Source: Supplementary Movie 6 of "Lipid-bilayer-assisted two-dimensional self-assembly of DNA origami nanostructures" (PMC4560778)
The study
The authors place flat DNA origami nanostructures on a mica-supported bilayer of the zwitterionic lipid DOPC, in buffer containing magnesium, and use high-speed atomic force microscopy (AFM) to study how the units behave and arrange there. It is a cell-free system.

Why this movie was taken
It belongs to a test of how origami concentration matters. The units are cross-shaped origamis whose four edges carry single-stranded T4 tails (four thymines) to prevent blunt-end stacking between units. The bilayer was treated with a 1 nM origami solution; the general protocol uses 10 nM, and a companion movie uses 5 nM. Single panel, greyscale AFM topography, with no fluorescent marker: brighter normally means higher. The AFM tip builds each image line by line, so different rows are recorded at slightly different times. Image size 800 nm × 600 nm, scanned at 1 frame per second, played two times faster than real time; 40 frames. No clock or scale bar is visible in the frames supplied.

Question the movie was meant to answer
At this origami concentration, how do the units behave on the bilayer surface over time, and how are they arranged?

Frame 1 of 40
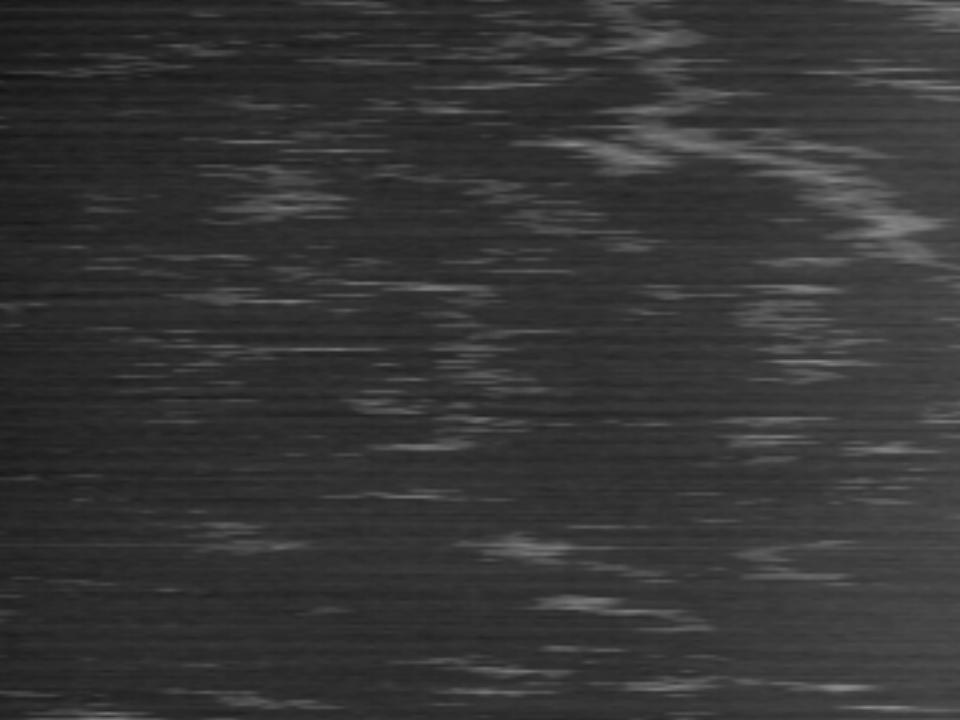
The system is a sparse population of cross-shaped DNA origami units adsorbed on a fluid DOPC bilayer supported by mica. DOPC carries no net charge, so the units are not held by simple electrostatic attraction to a charged lipid; from related work, magnesium ions probably bridge the DNA phosphates to the lipid phosphates. That attachment is weak enough to let a unit slide sideways while staying on the membrane. The T4 tails block base stacking between blunt helix ends, removing the main glue that would join edges, so any ordering would have to come largely from crowding. The experiment asks what happens when only 1 nM origami is supplied.

At present the units are mobile and unordered. No cross outline or lattice is resolved; the DNA appears as short raised streaks separated by wide stretches of bare bilayer, as expected if units shift between successive scan lines. Some streaks link into jagged bands, the longest near the upper right, running for more than 200 nm. That exceeds a single origami of roughly 100 nm, so it may be one unit drifting during the scan or several passing in turn. Pushing by the tip could add to the motion, and one frame cannot separate the two.

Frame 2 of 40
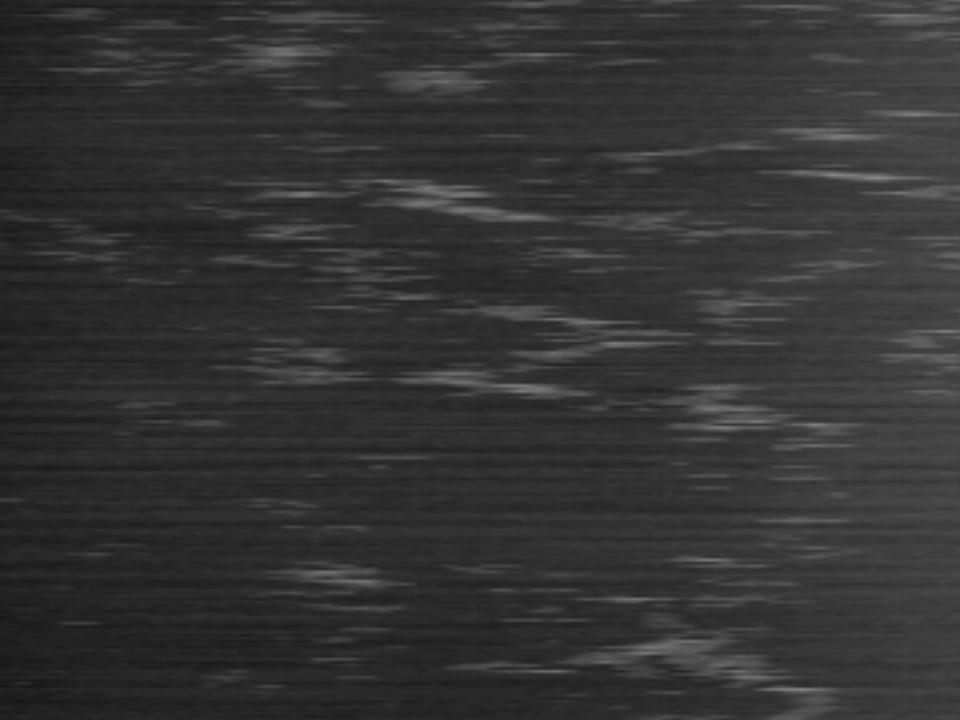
The origami units redistribute across the bilayer within about one second without settling into any arrangement. The long jagged band is gone from its former place, now mostly bare membrane with a few thin streaks, while other short slanted bands have appeared near the middle and at the lower right. This argues against a stable chain of joined units or a fixed bilayer defect, and supports a trail left by units moving during the scan.

The amount of raised signal falls only modestly, so the simplest reading is that units slide sideways while remaining membrane-bound, though exchange with the solution cannot be excluded. Some traces slant each way, as diffusion would produce, but in this scan rightward slants predominate, so pushing by the tip or flow may add a directed part to the motion. Probably the magnesium-mediated contacts give little lateral resistance on fluid DOPC, and at this low coverage neighbours are too few to cage a unit. Individual units cannot be tracked between the two scans.

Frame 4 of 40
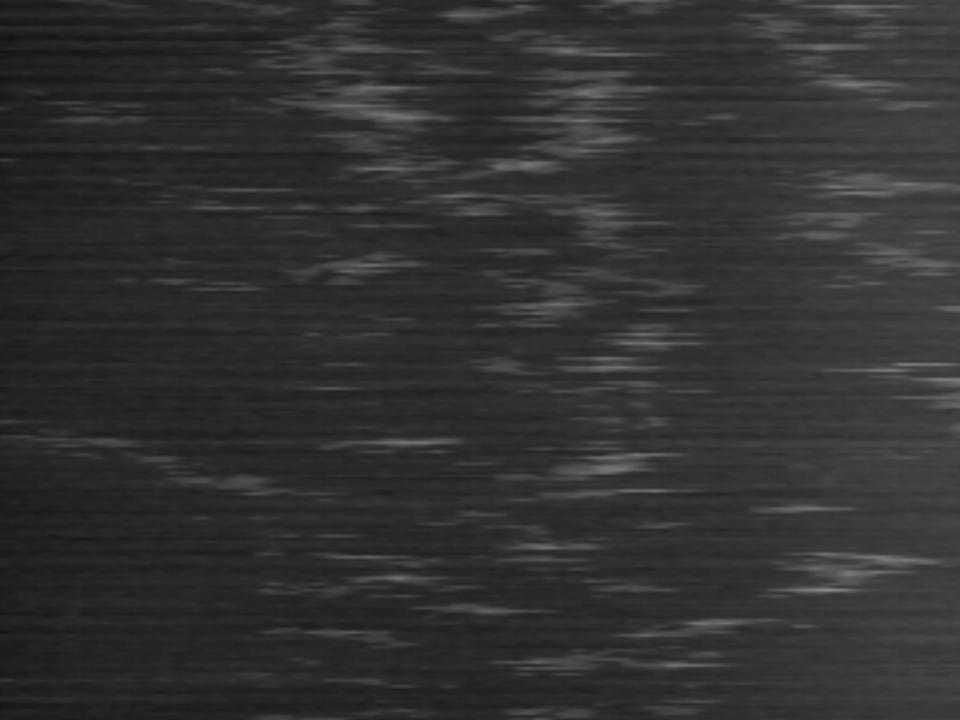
The units keep wandering over the membrane, and over these two seconds none of them sticks. The bands across the middle are replaced by a different set after one second and by another after two, so the pattern loses its memory between scans. That is what weakly held units on a fluid bilayer should do; a trapped unit or a lattice would reappear in place.

Within a single scan, the motion looks uneven. Two ragged patches in the upper centre, each roughly 100 nm across, may be units that lingered while the tip crossed them, jittering enough to blur their arms. The thin slanted trace at the left spans about 250 nm sideways over roughly a tenth of a second of scanning. If one unit made it, diffusion of a few tenths of a µm² per second would suffice, though tip pushing or several units could also explain it. Picking out the longest swing favours the fastest steps, so the typical mobility is probably lower. The two patches seem linked at their lower ends, but this is probably a chance overlap of traces: T4 tails disfavour stacking, and no joint persists from earlier scans.

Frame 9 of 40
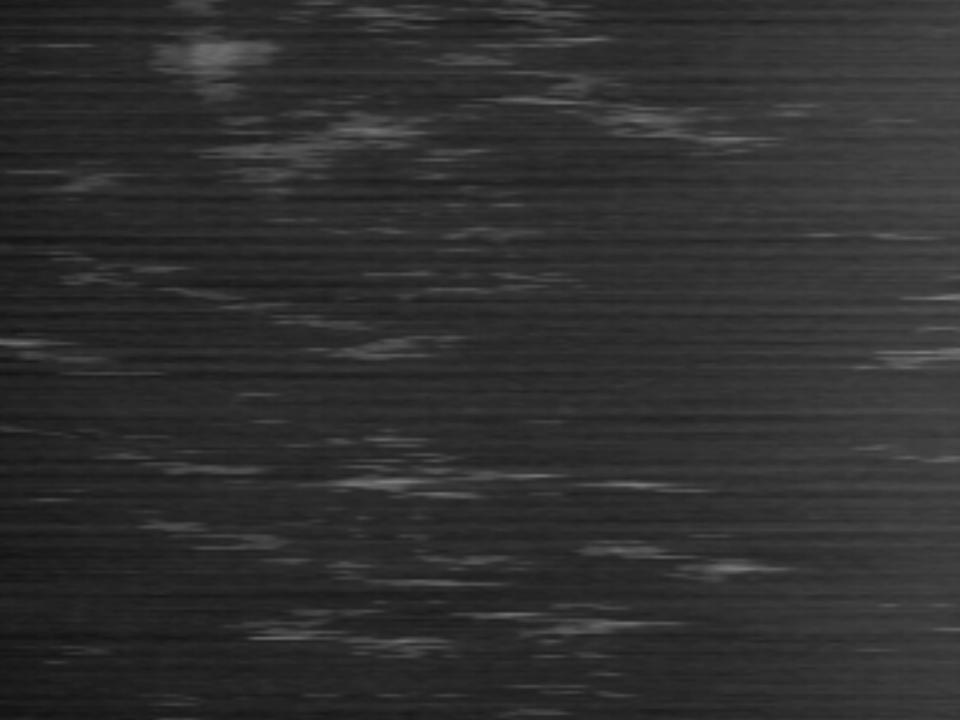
One origami unit has slowed enough to be resolved, while the rest keep diffusing. Near the upper left, a compact raised body shows a crossbar about 100 nm wide with shorter arms above and below, the size and shape expected of a single cross. This site held no such body two seconds ago. The unit was already there one second ago, and since then it has shifted by only a few tens of nanometres, whereas other units leave traces hundreds of nanometres long within a fraction of a scan. Such a contrast suggests temporary pinning, probably at a small bilayer defect, exposed mica or an unusually strong set of magnesium contacts; two scans cannot say which, or how long it will last.

No neighbours cage this unit, so crowding is an unlikely cause. Around it, the traces still change every second: a prominent slanted band near the centre lasted one scan and vanished. The population therefore remains mobile and unordered, with no lattice.

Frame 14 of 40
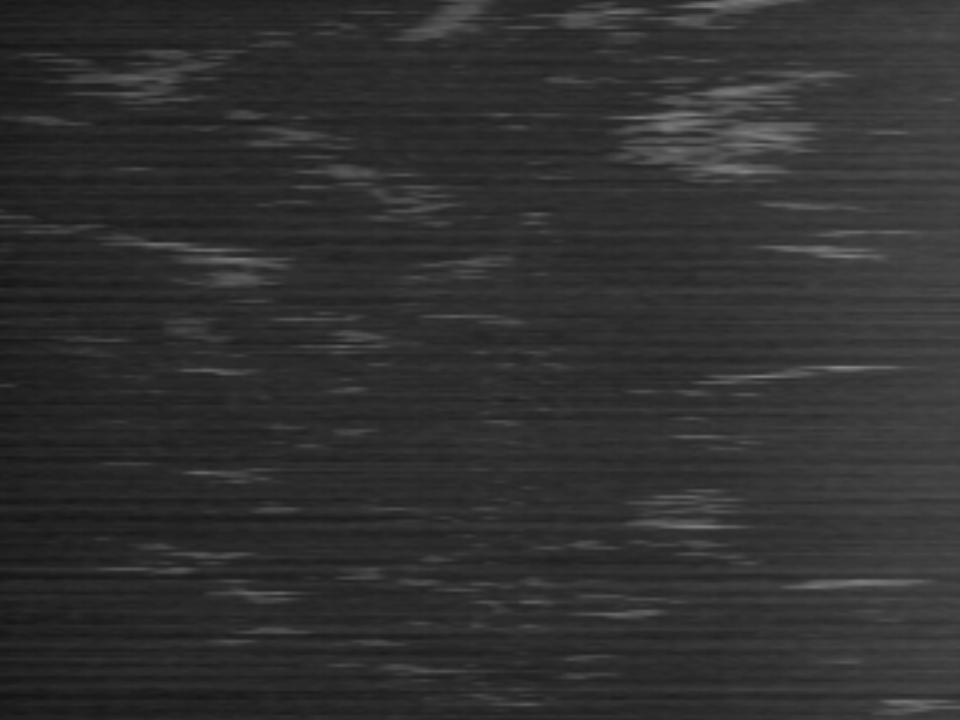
The pinned unit breaks free: the compact cross near the upper left is gone one second later and does not return to that spot. It was caught in two successive scans and missing from those on either side, so its hold lasted between one and three seconds. That makes a deep, permanent trap unlikely and favours a weak, reversible one, probably a cluster of magnesium contacts that broke or a slight push from the tip. Whether it slid away or desorbed cannot be told.

Elsewhere units keep moving, and the traces are replaced every second. A ragged patch at the upper right, roughly 170 to 190 nm wide and 90 nm tall, was absent one second earlier. It is wider than a single cross, so it is probably one unit jittering sideways while the tip crossed it for about 0.15 seconds, or two units passing close together.

Over the last two seconds, the central membrane below the top third loses almost all of its unit-wide traces and shows only columns of fine flecks less than about 30 nm across, too narrow for a whole cross. Traces toward the sides persist, so the DNA has not simply washed off. Flecks aligned over nearly the whole scan height are more like poor tip contact than small DNA pieces, though units moving too fast to be traced remain possible. No ordered arrangement has formed.

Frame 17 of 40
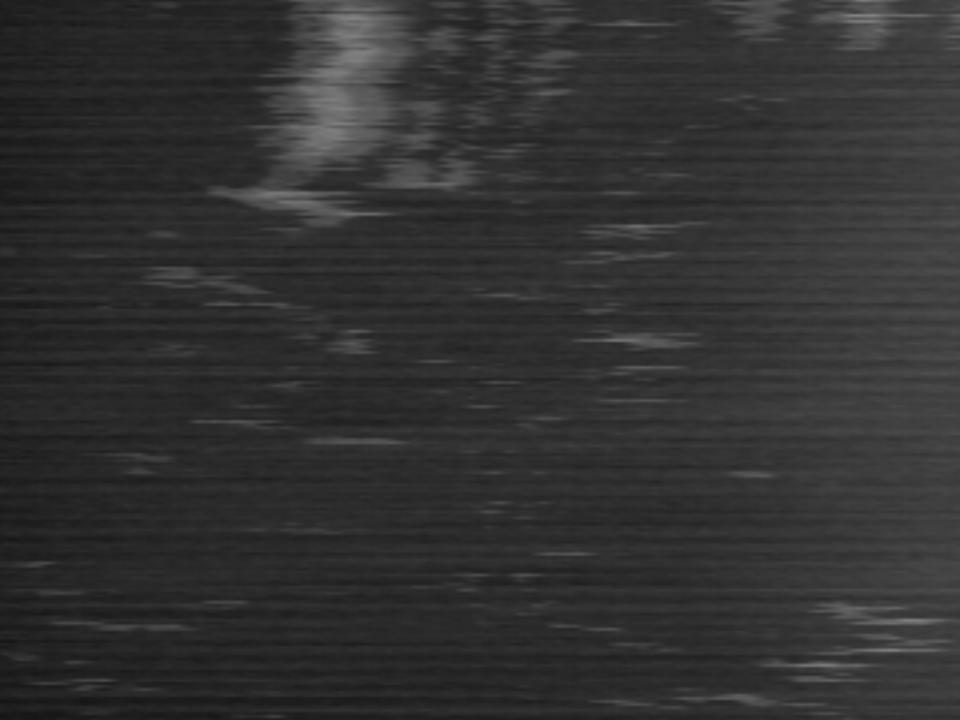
One origami unit, or a close pair, is now held at the upper left while the rest of the visible population thins. The raised trace is about 100 nm wide, matching a single cross, but extends roughly 180 nm down from the top edge, or about 0.3 seconds of scanning. It stays within a few tens of nanometres for most of that time and stands brighter than the cross resolved earlier, as expected if the tip follows a slow unit more fully. The extra length may mean two units close together or one dragged along with the advancing scan line. At its lower end the trace swings left and sharply back right, so the attachment still gives.

Dotted columns of fine flecks flank it on the right. They resemble the flecks seen in the central membrane over the preceding seconds, so they are probably the same imperfect tip contact, not a second resolved unit.

Elsewhere, traces concentrate on the right after one second, then toward the upper left a second later. By the end the lower two thirds of the bilayer is nearly empty of unit-wide traces, apart from a group at the lower right. Units may have wandered out of the field, but incomplete tip tracking could hide them too. No cluster or lattice forms.

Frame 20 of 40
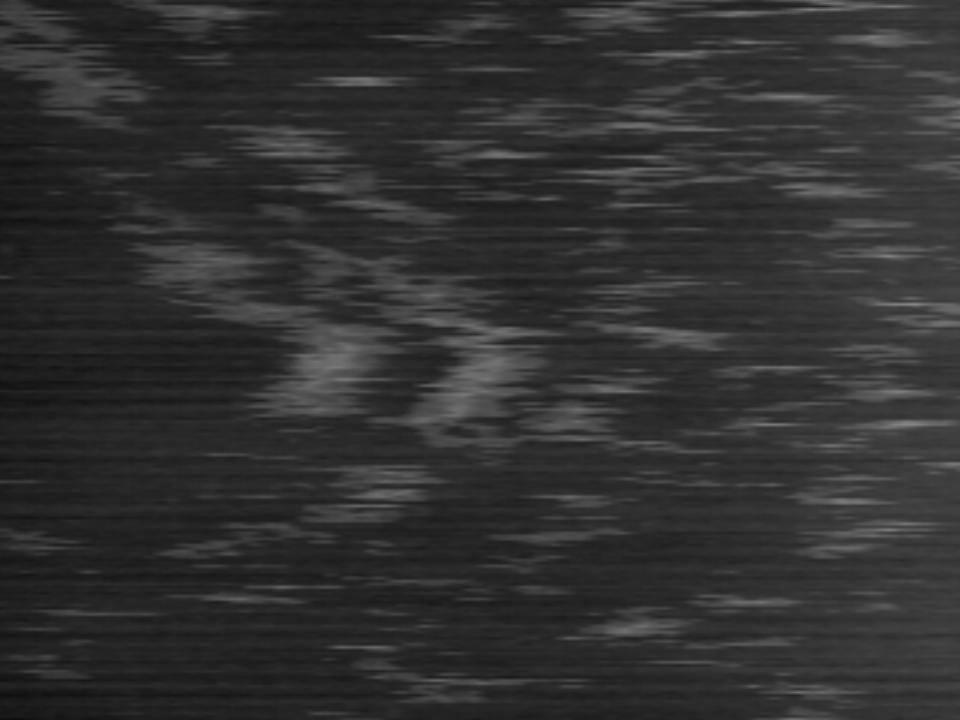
The held origami lets go, and then many more units register on the membrane. A raised body occupied the same upper-left site one second on, shifted by only about 20 to 30 nm, and was still there in the first lines of the following scan. The hold therefore lasted at least two seconds. Its release seems to be caught: the trace slides left by about 110 nm in less than 0.1 seconds and breaks into streaks. If one unit did this, it was freed sideways along the membrane, by thermal escape or a push from the tip, before any desorption.

Until then the central membrane still showed only fine flecks. Within the next scan the visible DNA roughly triples, and unit-wide traces return across that central strip. Units may have diffused in or landed from solution, but so abrupt a recovery over most of the field suggests that better tip tracking revealed units it had been missing.

Near the centre-left, two broad traces run side by side about 120 nm apart, roughly one cross width. Both slant right and then swing back left over about 0.2 seconds. Two neighbouring units may be moving together in loose contact, though shared tip drag or scan drift would produce the same parallel paths. Neither was there a second earlier, so this is a momentary pairing at most, not a lattice.

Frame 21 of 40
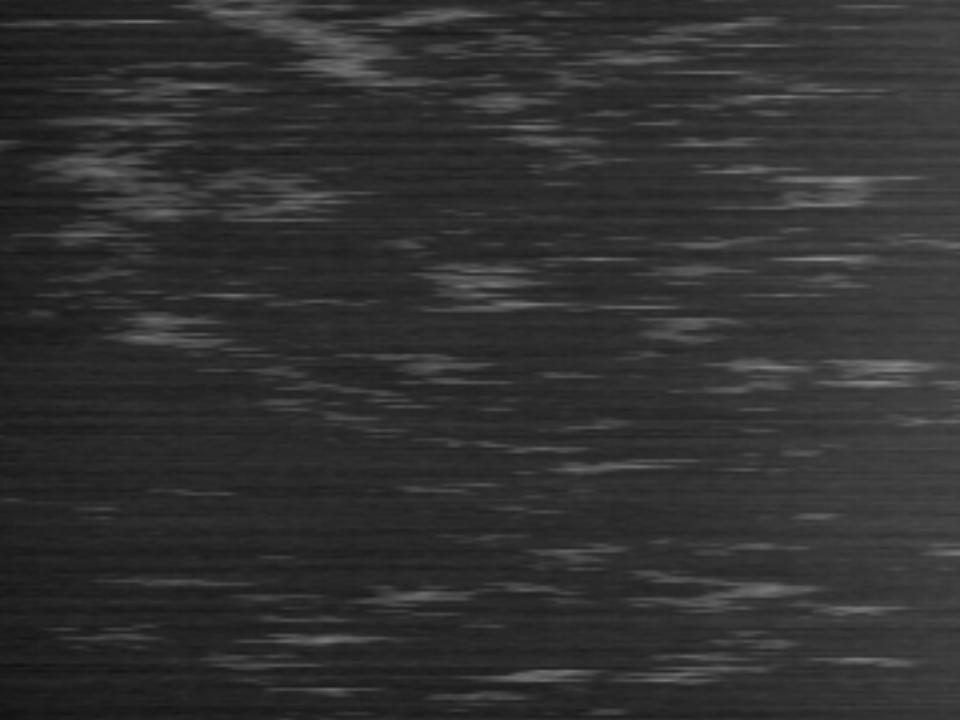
The side-by-side pair separates or moves on within one second, as expected for units with no lasting bond between them. The membrane the two traces occupied near the centre-left is now mostly bare, crossed only by thin, broken streaks. This supports a chance meeting: with T4 tails disfavouring stacking and no crowd of neighbours to confine them, nothing would hold two units together.

Units also move independently. Near the top, during the same scan lines, one broad trace runs rightward while another, farther right, runs leftward, which drift of the whole image cannot produce. A faint broken trail from the left toward the centre covers about 400 nm sideways in under 0.2 seconds; if one unit made it, mobility is in the range estimated earlier, though several units could have contributed.

Two ragged patches lie close together at the upper left, but nothing shows contact. Many traces remain elsewhere, so the sparser centre probably reflects local redistribution, and no order emerges.

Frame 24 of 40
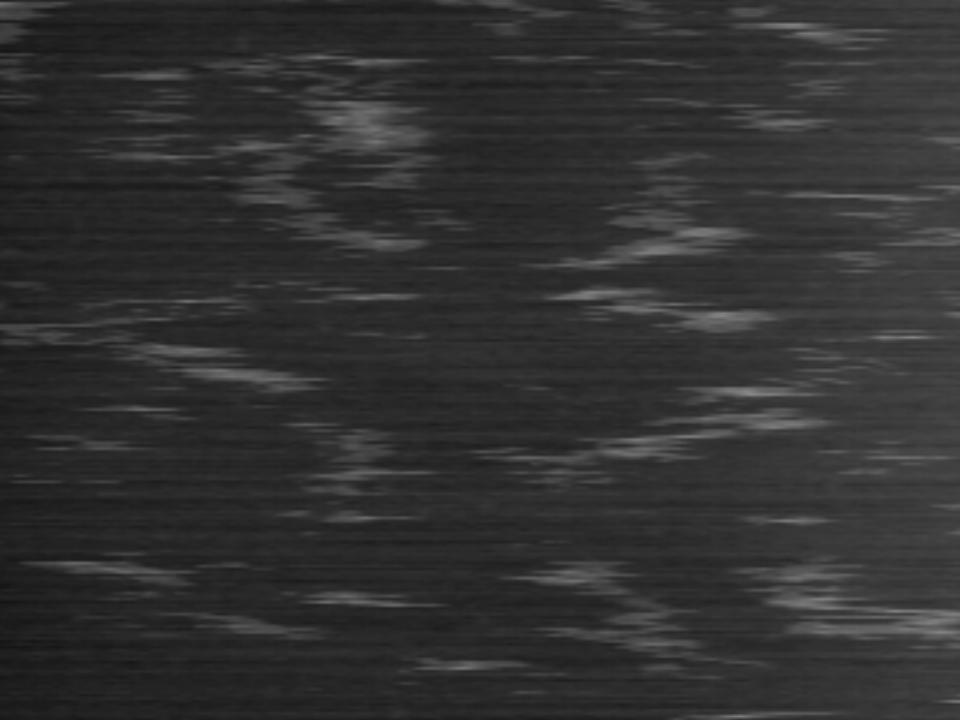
The origami units keep diffusing with no lasting pinning or order over three more seconds. Nearly every trace is replaced from one scan to the next, including the two ragged patches that sat close together at the upper left. A patch about one cross width near the top recurs in almost the same place for two scans before it goes, perhaps a brief hold, though chance coincidences can look as similar.

The current scan catches what may be one unit's random walk. On the right, successive traces run left, then right, then left again over about 0.4 seconds. Individual swings cover roughly 140 to 220 nm in 35 to 55 milliseconds, equivalent to a few tenths of a µm² per second, although such long swings are the fast end of the motion. The reversals fit thermal diffusion better than steady tip drag, though gaps between the segments mean several units could have contributed.

Near the upper centre-left, a dense patch about 100 nm wide is probably a unit that briefly lingered. A second trace passes about one cross width away and then swings beneath it, so neighbours can meet without visibly locking together, as expected for T4-tailed edges at low coverage.

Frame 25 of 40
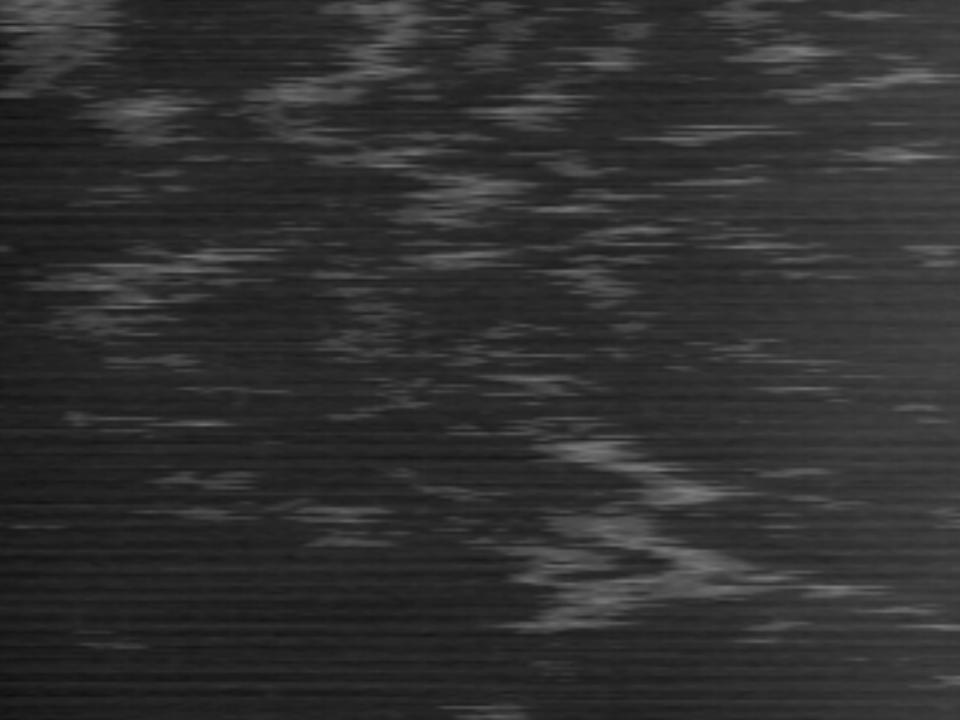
The origami units go on diffusing, and nearly every extended trace from a second ago is replaced, but several units now leave broader, more continuous trails. In the lower right, one trace about a cross width thick runs right by roughly 100 nm, then back left by about 150 nm, within about 0.15 seconds. If one unit made it, mobility is around 0.1 µm² per second, within the spread expected of random steps. The sharp reversal again argues against steady tip drag.

A second trace begins beside the first and seems to merge with its returning arm. Two units may be brushing past each other, but overlapping paths would look the same, so this is no evidence of binding.

At the upper left edge, a patch about 100 nm wide is probably a unit lingering there, near a fainter trace seen one second earlier. Traces crowd the upper third while the lower left is almost bare. Chance gaps are expected of a dilute, uncaged population, but the top of the field has been the richer part in most scans, so uneven tip contact down the scan probably contributes. No lattice forms.

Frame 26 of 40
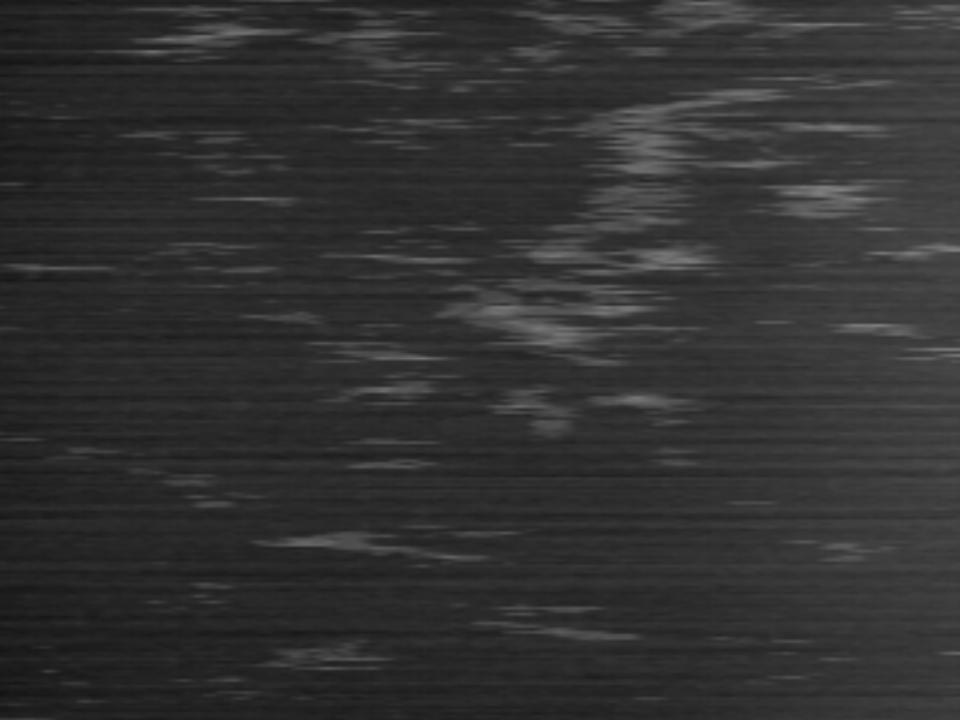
The origami units that left the broad trails have moved on or detached within one second. The membrane under the sharply reversing lower-right trace is now almost bare, and the unit that seemed to linger at the upper left edge is gone, so that hold was again brief. Neither the apparent merging of traces nor the lingering left a lasting structure.

Right of centre, one unit may be moving more slowly than most. Its trace, about 80 to 100 nm wide, stays nearly in place for some 0.1 seconds, then steps left and later turns back right. The leftward excursion of roughly 190 nm in 0.3 seconds would imply somewhat under 0.1 µm² per second, perhaps from transiently stronger magnesium contacts. Side-by-side patches midway suggest a second unit passed about one cross width away, so the identity of the later segment is uncertain.

Fewer traces register lower down, as in many earlier scans. A local fluctuation may deepen the gap, but a recurring excess at the top points to uneven tip contact along the scan as well as real emptiness. The units remain unordered.

